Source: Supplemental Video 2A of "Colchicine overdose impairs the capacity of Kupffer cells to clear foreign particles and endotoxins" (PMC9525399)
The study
The authors use two-photon intravital imaging of intact livers in anaesthetised mice to study Kupffer cells, the resident macrophages of the liver, and how they are affected by colchicine, a drug that prevents microtubule formation.

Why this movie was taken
It is the control recording, from a mouse not intoxicated with colchicine, for a test of how Kupffer cells handle foreign particles. Kupffer cells are marked by a red-fluorescent anti-F4/80 antibody injected intravenously before recording. Green-fluorescent carboxylate-modified nanospheres (100 nm, 40 µl) are given through a tail vein catheter while recording; the 0 min frame is before they are given. The source of the blue signal and of the bright cyan-white spots is not stated for this movie. Single panel, 74 frames, printed clock from 0.0 to 15.6 min; scale bar 50 µm.

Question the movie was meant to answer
After the nanospheres are injected, where does green signal appear in the living liver, does it change over time, and how does it relate to the red-marked cells?

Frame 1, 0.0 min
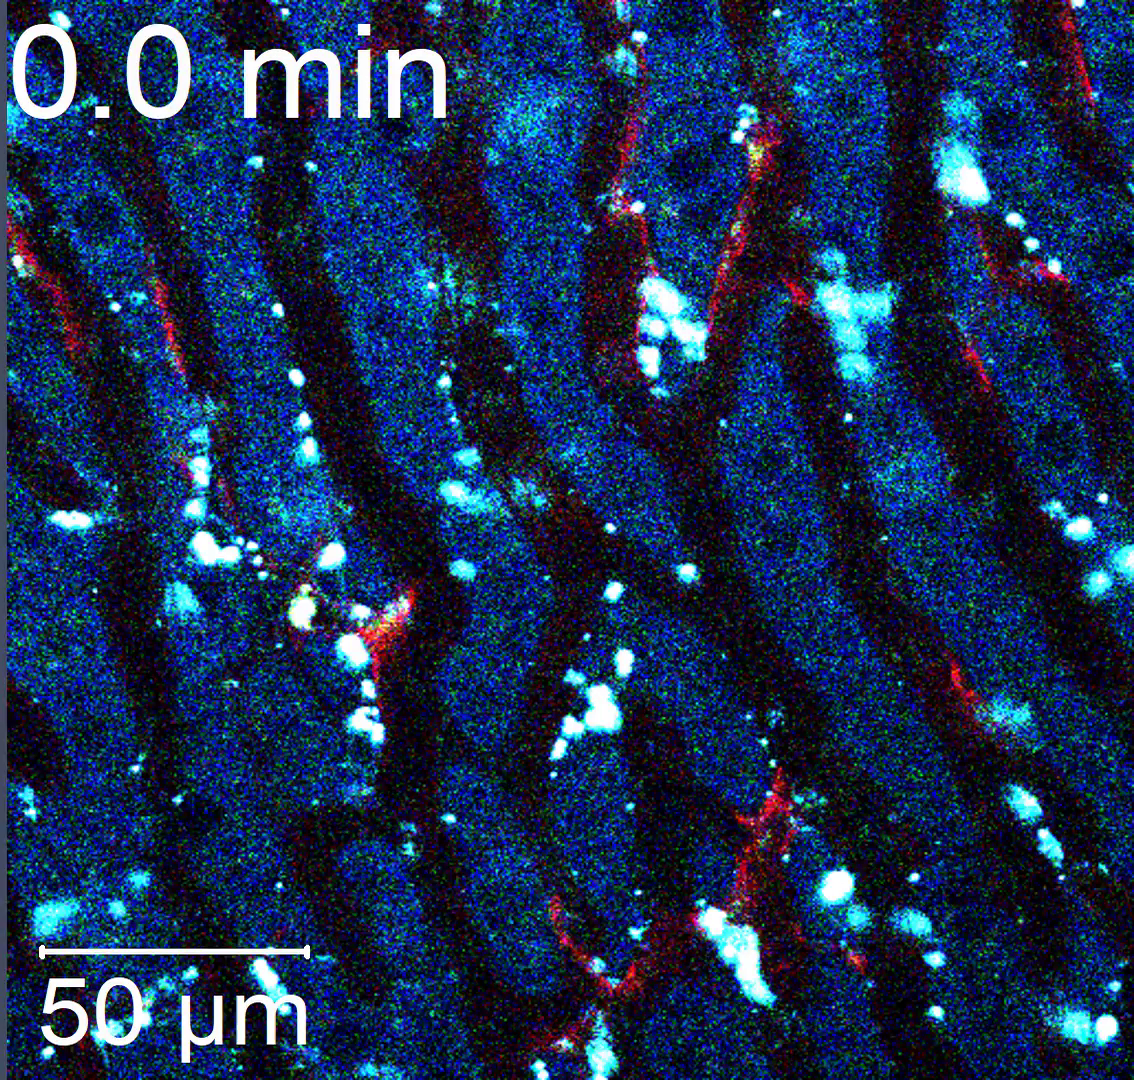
This is living liver with its blood supply intact. Plates of hepatocytes, probably seen by their own autofluorescence (the source is not stated), alternate with sinusoids, the roughly 10 µm wide capillaries that appear as dark, branching channels. Kupffer cells, marked by anti-F4/80, lie along the sinusoid walls as thin strips and branched bodies, some at forks, where passing blood washes over their surface. From other work, these resident macrophages capture particles from the blood, with scavenger receptors binding negatively charged ones such as carboxylated beads, then internalise them and carry them along microtubules toward lysosomes. The nanospheres will test that capture in an animal whose microtubules have not been disrupted by colchicine.

At this moment the system is at its pre-injection baseline. The sinusoid lumens hold no nanosphere signal above scattered noise, so the blood carries no tracer yet. The very bright droplet clusters beside the sinusoids are already present and so cannot be nanospheres; their position and grape-like form suggest retinoid-rich lipid droplets in stellate cells, though this is a guess. A few F4/80-marked cells already overlap with signal in the nanosphere channel, probably autofluorescence or nearby droplets, so uptake must be judged as a gain over this background.

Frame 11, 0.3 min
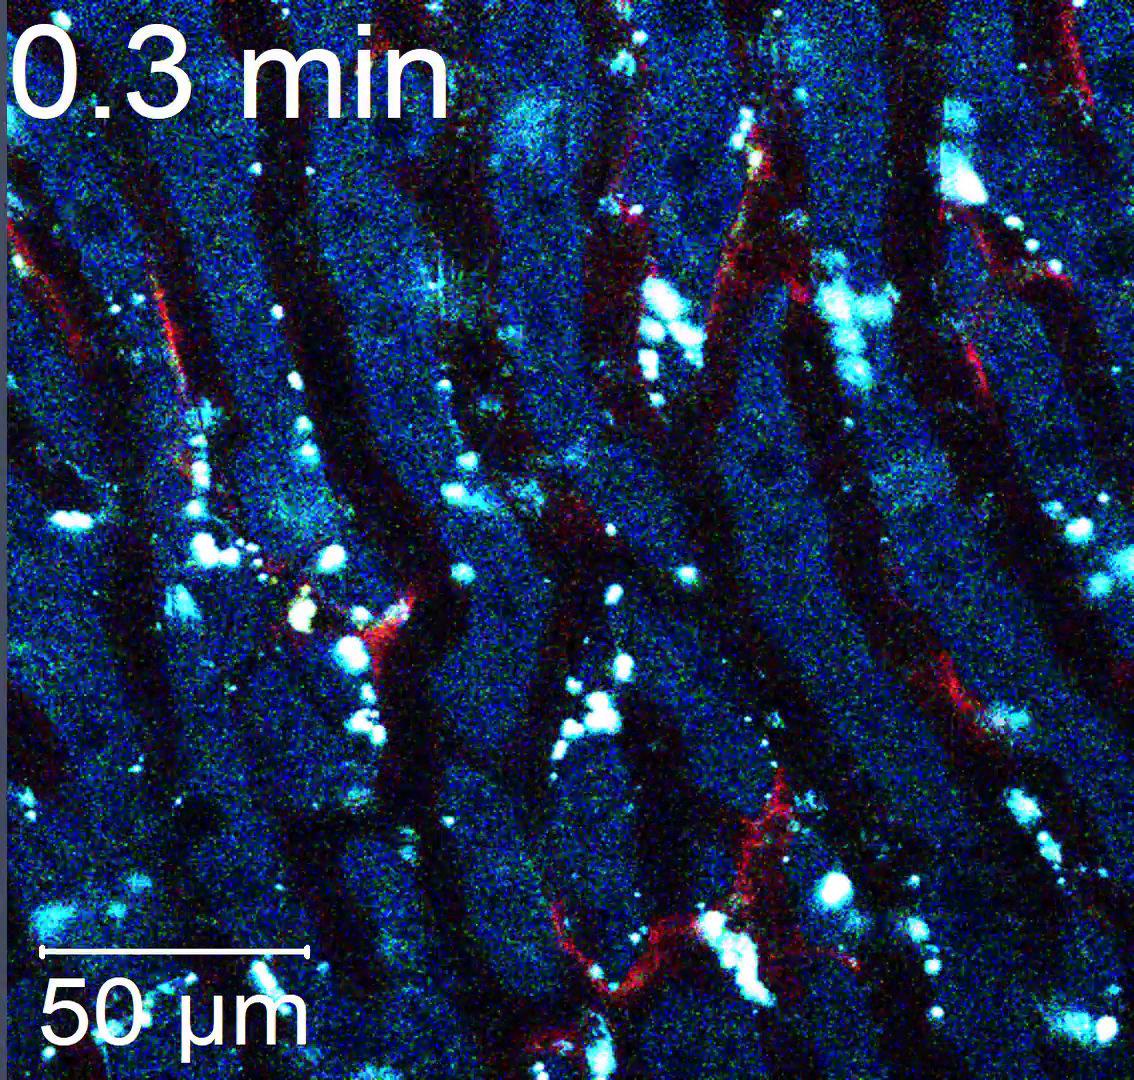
The liver is still at baseline: over these roughly 20 seconds no nanosphere signal above noise has reached the sinusoid lumens, and no Kupffer cell shows a sustained gain in it. The thin F4/80-marked cell along one sinusoid wall looks slightly more mixed with nanosphere-channel signal now, but it flickered similarly in earlier moments, so this is not evidence of capture. Either the beads have not yet been given or they have not reached these vessels.

The Kupffer cells hold their positions along the walls and at forks, as expected of resident macrophages that wait for blood to bring particles to them. Small changes in their outlines are probably slight tissue motion through the focal plane rather than crawling. The bright droplets also stay put while blood should be flowing past, which fits contents of fixed cells beside the sinusoids, though it does not identify those cells.

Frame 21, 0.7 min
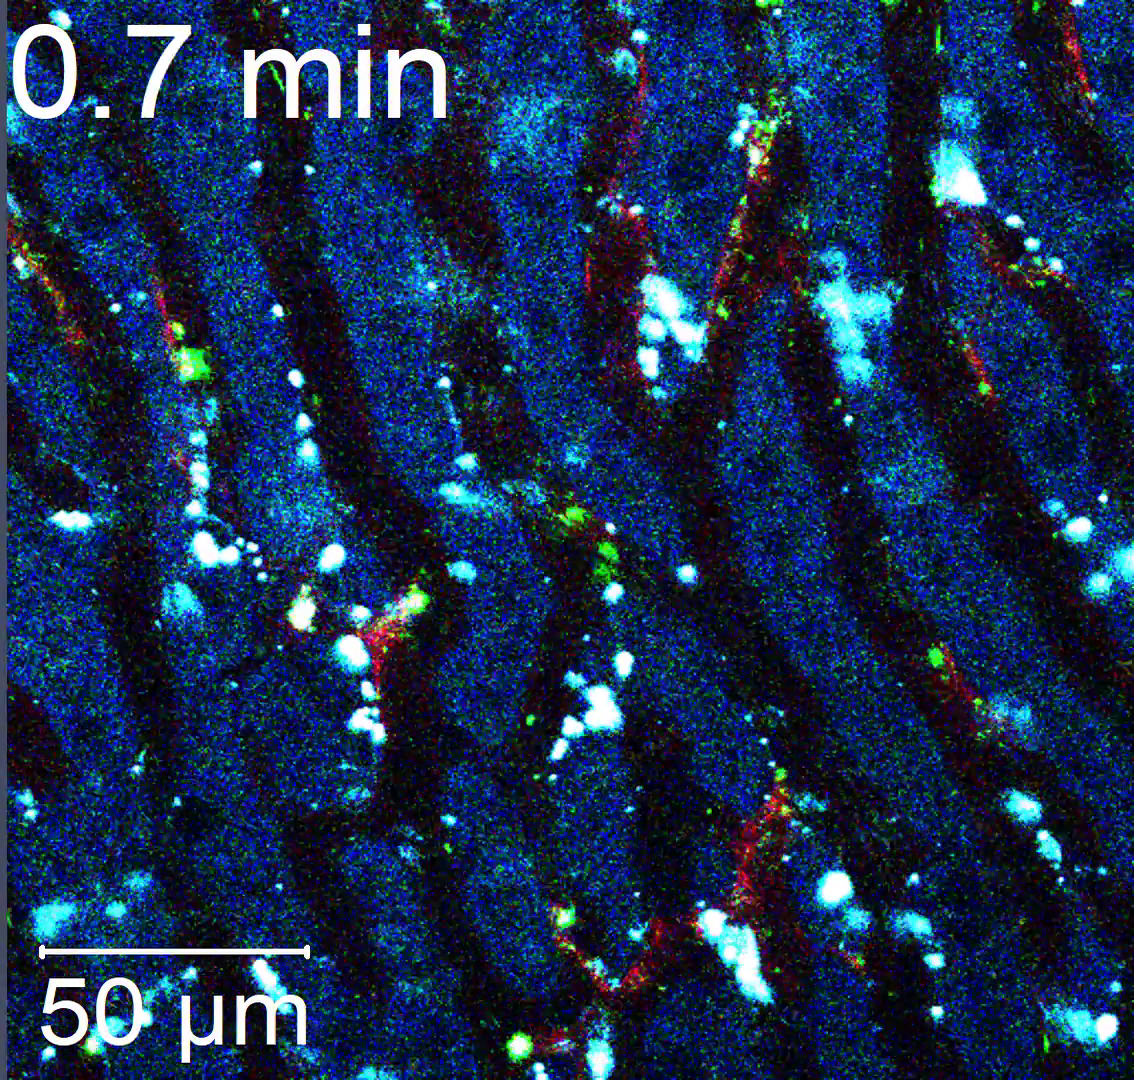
The nanospheres have reached these sinusoids, and Kupffer cells begin holding them within seconds. Signal first enters the lumens between about 0.4 and 0.5 min, as separate specks, streaks and a few clumps several micrometres across. Many are gone by the next moment, so they are probably carried by blood. Single 100 nm beads would not look this large, so the clumps are probably bead aggregates or beads bound to circulating cells.

Other signal stays put from 0.5 min: at the lumen-facing tip of the branched F4/80-marked cell, and at a sinusoid fork with weak F4/80. Spots also collect along several other Kupffer cells, including the cell at the upper fork from about 0.6 min, whereas hepatocytes show no clear gain. This fits receptor-mediated binding at the surface facing the flow; internalisation cannot yet be resolved. The large clump beside the thin Kupffer cell appears only at 0.7 min, so it may be caught or merely passing.

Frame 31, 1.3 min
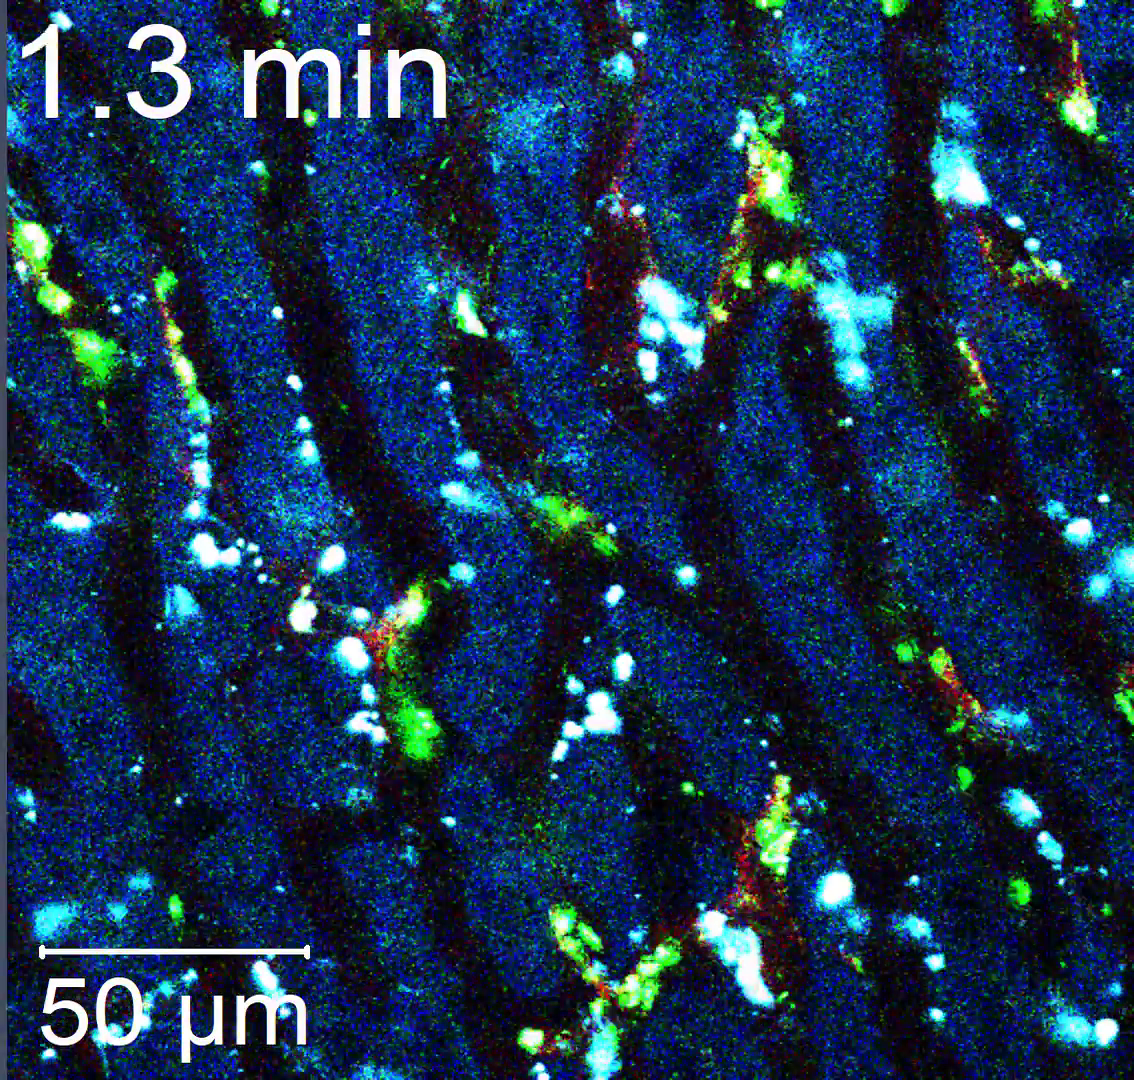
Kupffer cells are now stopping bead aggregates out of flowing blood and building up a lasting load. From about 0.7 to 1.0 min large clumps sweep through several sinusoids, smeared by motion during the scan and gone by the next moment. Others are arrested on F4/80-marked cells and stay: one wall strip takes a clump at 0.8 min, a second at 0.9 min and a third by 1.3 min, and the cell at the upper fork, so far only stippled with beads, gains lasting clumps on its far arm from 0.8 min and on its main body from 0.9 min. The clump beside the thin Kupffer cell was truly caught: it never leaves and flattens along the cell. Since hepatocytes and open lumens show no matching gain, this is local capture, probably scavenger-receptor binding with uptake beginning, though surface and internal beads cannot be separated.

Not all retention matches F4/80. A mass seen from 0.7 min just beyond one branched cell grows in one step at 0.9 min, as if another aggregate had lodged there, and by 1.3 min extends along the lumen. It could be beads piled on an unlabelled cell process, endothelial uptake or a lodged aggregate.

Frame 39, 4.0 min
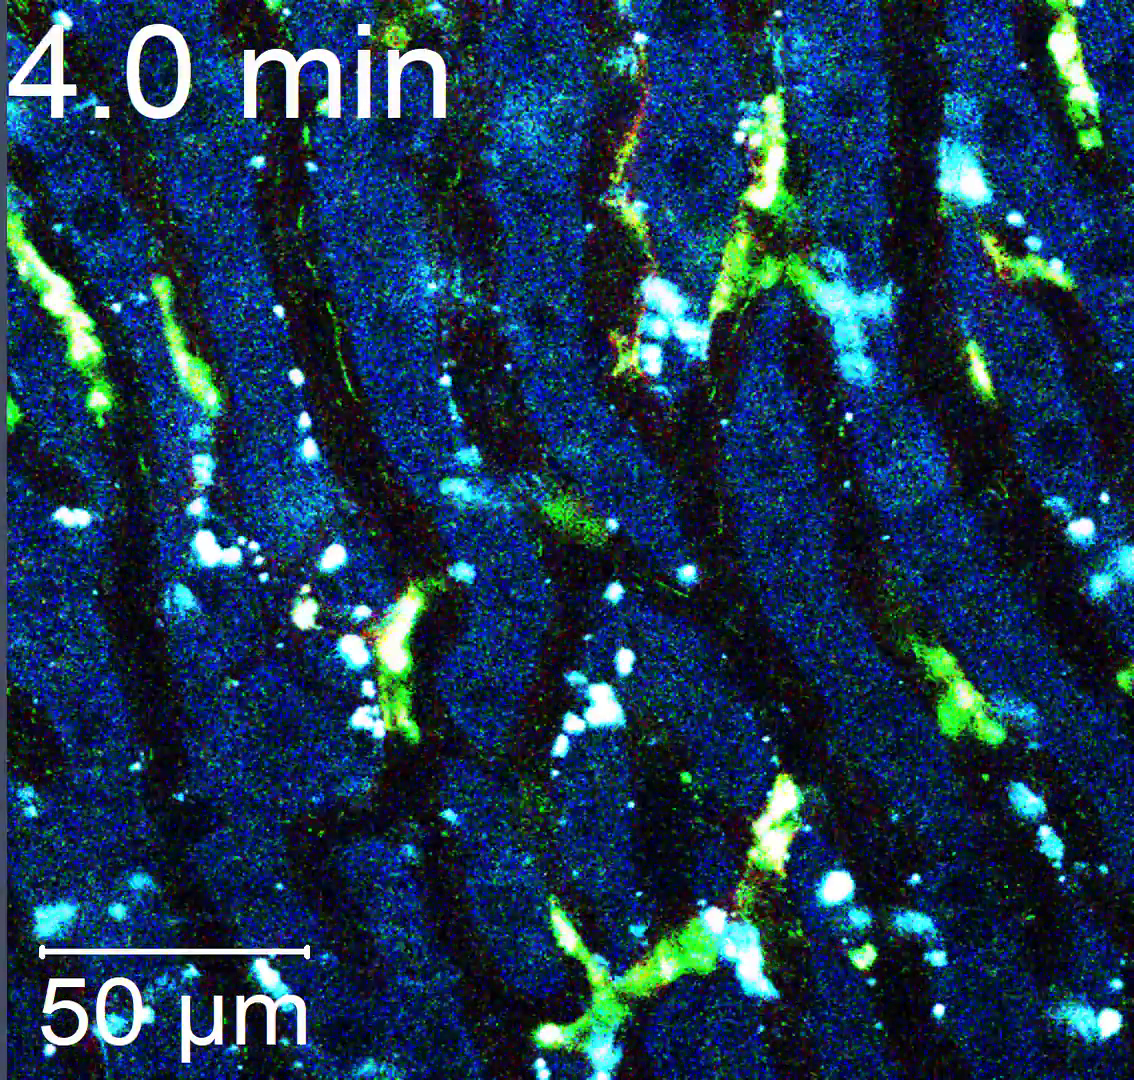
Kupffer cells are turning scattered surface deposits into a dense load that spans much of each cell. At 1.3 min nanosphere signal sat on them as separate spots; by about 2.3 to 2.6 min the spots had begun to merge, and by 4.0 min signal is nearly continuous along several cells and covers about 70% of the area that F4/80 marked before injection. That earlier outline is the safer reference, because the brightest beads also spill into the F4/80 channel. The strip beside the upper fork cell and the lower part of one branched cell's upright arm are still only partly filled. Continued capture probably combines with spreading and internalisation, though lysosomal delivery cannot be seen. Hepatocytes still show no lasting gain.

Capture is not always final. The mass beyond the branched cell stretched along the lumen by 1.6 min, then broke up by 2.0 to 2.3 min, leaving signal continuous with that cell. That argues against stable endothelial uptake and favours loosely held beads, partly drawn in or washed away. Another clump beside a thin Kupffer cell stayed from 2.6 to 3.0 min, then left. Fine lumen streaks at 3.6 to 4.0 min suggest some beads still circulate, but the slower sampling now misses brief passages.

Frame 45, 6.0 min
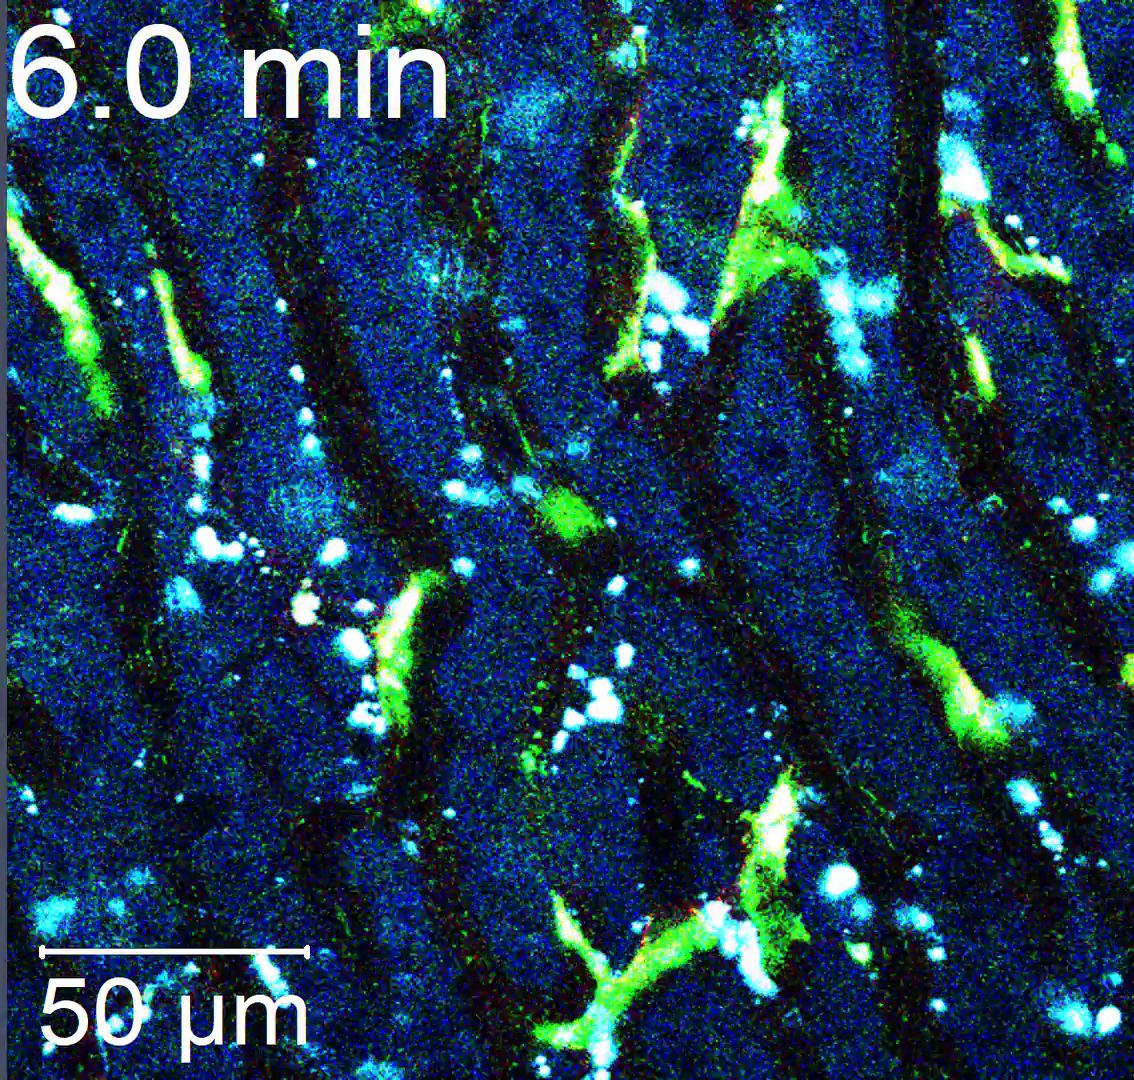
Kupffer cells are still adding to their nanosphere load, and those that lagged are now catching up. At 4.0 min two thin cells near the upper fork still showed mostly F4/80 along parts of their length; nanosphere signal thickens along the larger one from about 5.3 min and overlaps most of both by 6.0 min. The lower branched cell's gap below its bright tip also fills gradually. The blood is supplying material for this: fine specks and streaks in the open lumens rise to at least twice their number at 4.0 min, peaking around 5.0 to 5.6 min. They may be later-arriving beads or fragments of larger aggregates. Fresh capture therefore probably contributes alongside inward movement and spreading. Some of the last step may reflect a slight focus shift, since other structures also change at 6.0 min.

Weakly held material continues to come and go: a clump in a central sinusoid appears at 4.3 min, lingers and fragments by about 5.6 min, while a knob just beyond another loaded Kupffer cell is present only at 4.6 min. The compact patch at the central fork, with little F4/80, instead persists and becomes denser, so it may be a poorly labelled Kupffer cell or endothelial uptake. Hepatocytes still show no clear gain.

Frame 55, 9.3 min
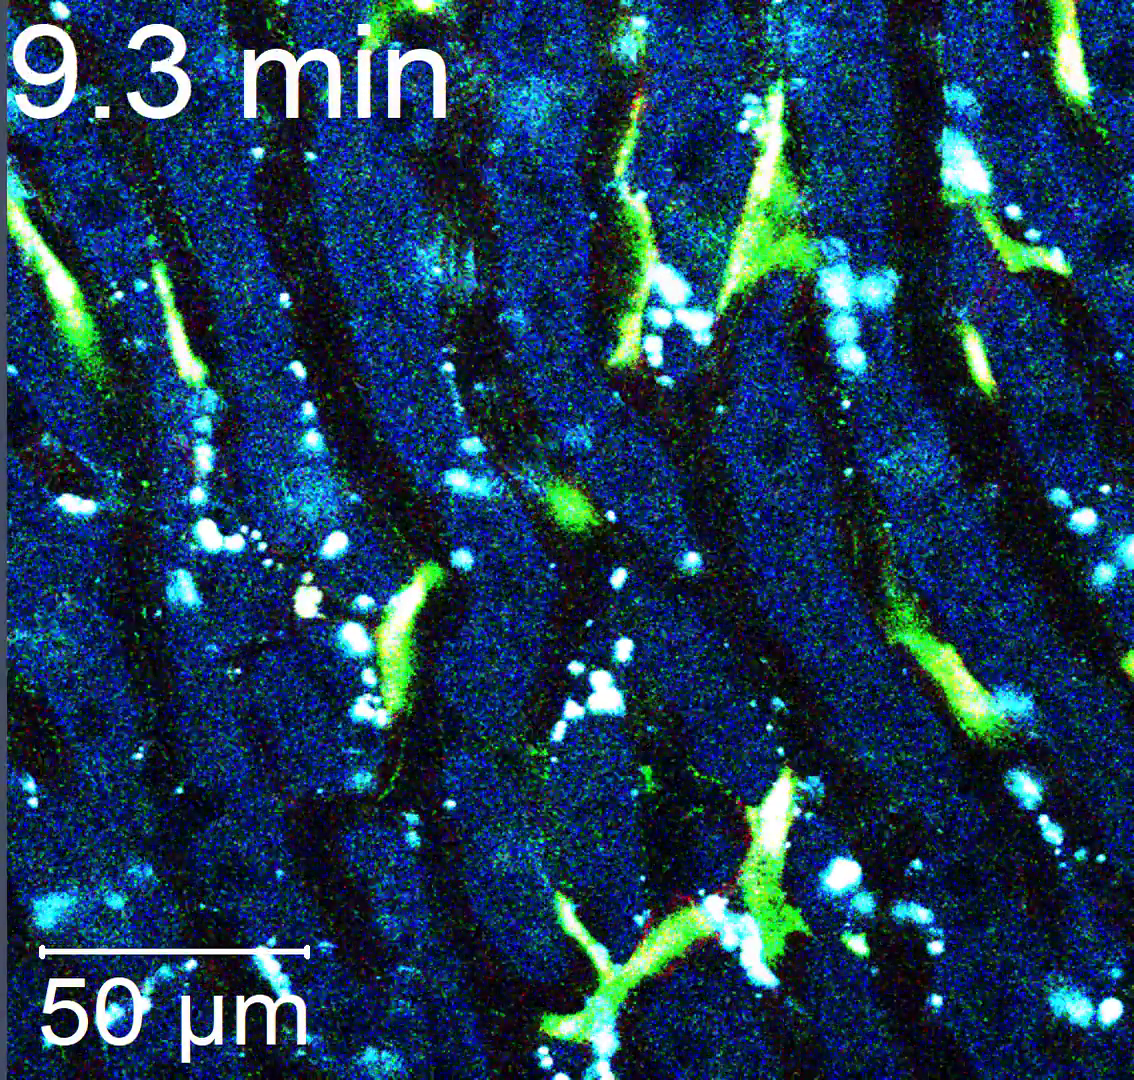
The Kupffer cells have moved from rapid loading to holding: most of their nanosphere load was in place by 6.0 min, and the next three minutes bring only small changes. The branched cells, wall strips and fork cell stay filled along most of their length, with no sign of wholesale release. Fine lumen streaks continue intermittently but are sparser by 9.3 min, so falling supply from blood probably explains much of the slowdown; saturated uptake is possible but untested. Narrow F4/80-rich margins border parts of the lower branched cell, which would fit beads lying inside the membrane, although a slight offset between channels could look the same.

Weak attachment still occurs. Signal at one sinusoid wall fades from 6.0 min, while a small clump beside another lumen appears at 8.3 min and is fainter by 9.3 min. A fine thread near the lower branched cell's tip persists, perhaps a thin cell process or lightly labelled endothelium. Hepatocytes still show no clear gain.

